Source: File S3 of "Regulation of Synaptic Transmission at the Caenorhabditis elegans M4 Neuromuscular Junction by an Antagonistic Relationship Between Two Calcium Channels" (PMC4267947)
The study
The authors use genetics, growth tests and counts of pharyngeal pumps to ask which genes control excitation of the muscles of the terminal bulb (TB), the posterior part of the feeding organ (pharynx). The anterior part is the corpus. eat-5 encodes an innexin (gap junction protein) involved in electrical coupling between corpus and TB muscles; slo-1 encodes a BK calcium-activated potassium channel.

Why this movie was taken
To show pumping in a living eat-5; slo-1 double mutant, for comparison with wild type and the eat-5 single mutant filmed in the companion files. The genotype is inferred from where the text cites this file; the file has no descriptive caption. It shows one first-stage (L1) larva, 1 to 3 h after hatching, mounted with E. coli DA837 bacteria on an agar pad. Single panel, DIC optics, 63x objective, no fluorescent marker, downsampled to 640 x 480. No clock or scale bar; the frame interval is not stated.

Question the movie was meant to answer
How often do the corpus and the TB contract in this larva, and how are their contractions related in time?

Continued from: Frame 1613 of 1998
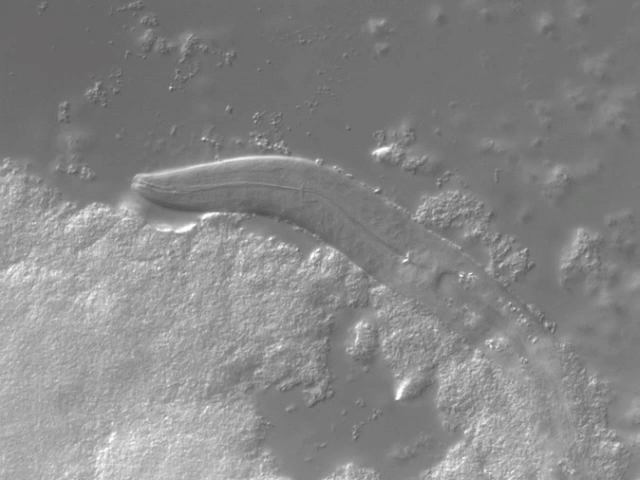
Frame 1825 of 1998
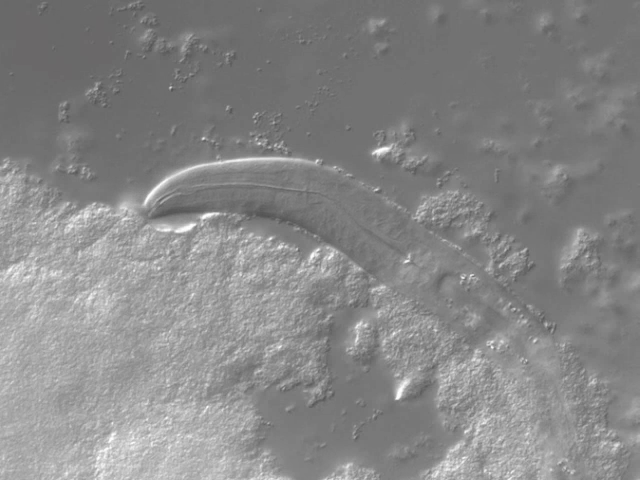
The TB contracts twice while the larva keeps foraging. First the isthmus relaxes: its lining stays clear ahead of the bulb to about 1625 with focus now stable, then fades, which supports a wave following an unseen TB contraction. At 1725–1729 the grinder loses its outline, is back by 1733, and the isthmus lining clears just ahead of it until about 1741. The same happens at 1813–1817, and the clear lining in the current frame is the wave that follows.

No full corpus opening is caught with either contraction. The corpus is thin at 1721–1733 and only slightly brighter at 1813, when the grinder has already begun to move. This could be TB excitation that does not depend on the corpus, with M4 as the likely source. But a corpus opening lasts fewer than 8 frames and these views are 4 apart, so a short or weak corpus pump could have been missed both times.

No clear corpus-only pump appears either, so pumping is sparse here. The neck muscles raise the nose at first, dip it toward the lawn by 1648, raise it again through 1754, then curl the mouth into the bacteria. The stronger buccal lines in the current frame follow from that bend.

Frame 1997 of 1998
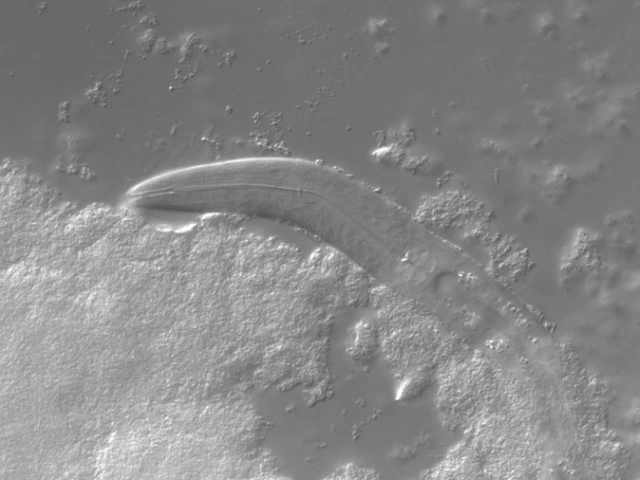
The pharynx ends the movie with one more TB contraction and a few corpus pumps. The isthmus wave after 1817 fades by about 1837. The corpus opens part way at 1853 and is thin at 1849 and 1857, with the grinder in place, so this is a corpus-only pump; a weaker brightening at 1905, during a head bend, may be another. At 1969–1973 the TB contracts: the grinder loses its outline, then recovers by 1977 while the isthmus lining clears just ahead of the bulb until 1985. The corpus is thin at 1965–1977, so either the TB fired without it or a short corpus opening fell between views.

The neck muscles lift the mouth out of the bacteria by 1854, curl it in again around 1900, and leave it at the lawn edge.

Over the movie I count 20 TB contractions, plus one inferred during the blur, and about 40 corpus openings. Fifteen TB contractions came within about 4 frames of a corpus opening and five had none captured, while about 25 corpus openings had no TB contraction. Every TB contraction was followed by an isthmus opening that ended at the bulb; no corpus-only pump was. So excitation often fails to reach the TB, as expected without EAT-5, but the TB is still active about half as often as the corpus.

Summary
The pharynx is a muscular pump: radial muscles pull the corpus lumen open to draw in bacteria, and the TB grinder breaks them up. Loss of EAT-5 should weaken electrical coupling from corpus to TB; loss of SLO-1 might strengthen M4's drive to the TB. In this larva the corpus opened about 40 times in 1998 frames, each opening lasting fewer than 8 frames, most often between about 490 and 1270 and rarely after 1560. The TB contracted 20 times, seen as the grinder losing its forked outline for about 4–8 frames (85, 173, 229, 265, 385, 445, 493, 585, 625, 693, 769, 905, 965, 1021, 1205, 1345, 1425, 1729, 1817, 1969), and probably once more during a focus loss near 1609. After each TB contraction the isthmus lining cleared and the opening ended at the bulb 8–12 frames later, probably peristalsis. Neck muscles kept dipping and lifting the mouth throughout, with a calmer spell around 765–1430. Times are frame numbers because the interval is unknown, and views 4 frames apart make the counts minimum estimates.

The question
The corpus contracts about twice as often as the TB. Fifteen TB contractions came within about 4 frames of a corpus opening, starting with it or slightly after and outlasting it. About 25 corpus openings had no TB contraction. Five TB contractions (173, 229, 1729, 1817, 1969) had no full corpus opening captured, but a short one could fall between views, so independent TB firing is possible and not shown. In companion file S1, presumably wild type, nearly every corpus opening (96 of 97) came with grinder movement. In file S2, presumably the eat-5 single mutant, I found 63 corpus openings and only 4 clear TB contractions. The double mutant lies between, so losing SLO-1 goes with a partial return of TB pumping. This is one larva per file, and nothing here shows that M4 release is the cause.

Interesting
First, TB contraction and the isthmus wave come as a package: all 20 visible TB contractions had one and none of the corpus-only pumps did. In other work M4 drives peristalsis, which always follows a pump but is infrequent [PMC6499512], so M4 may be supplying the excitation that also lets the TB fire. My confidence is high in the association and low in the cause. Imaging M4 and isthmus calcium, or removing M4 with a laser, would test it.

Second, in corpus-only pumps the opening stops at the cross-mark (273, 505, 549, 705, 1361), while in coupled pumps the anterior isthmus also opens (905, 965). In wild type the anterior isthmus opens with the corpus [PMC6499512], so excitation probably fails at this border. Confidence is moderate; calcium imaging of corpus and isthmus muscle in eat-5 would test it.

Third, a corpus-only pump often follows a coupled one by 12–20 frames (at least ten times), and later ones can be spaced further apart (781, 817, 861; 1037 to 1173) until the next coupled pump. The TB may still be refractory, or one burst of pharyngeal nerve activity may start each run. Confidence is moderate for the pattern; frame-by-frame counts with electrical recording of the pharynx would test it.

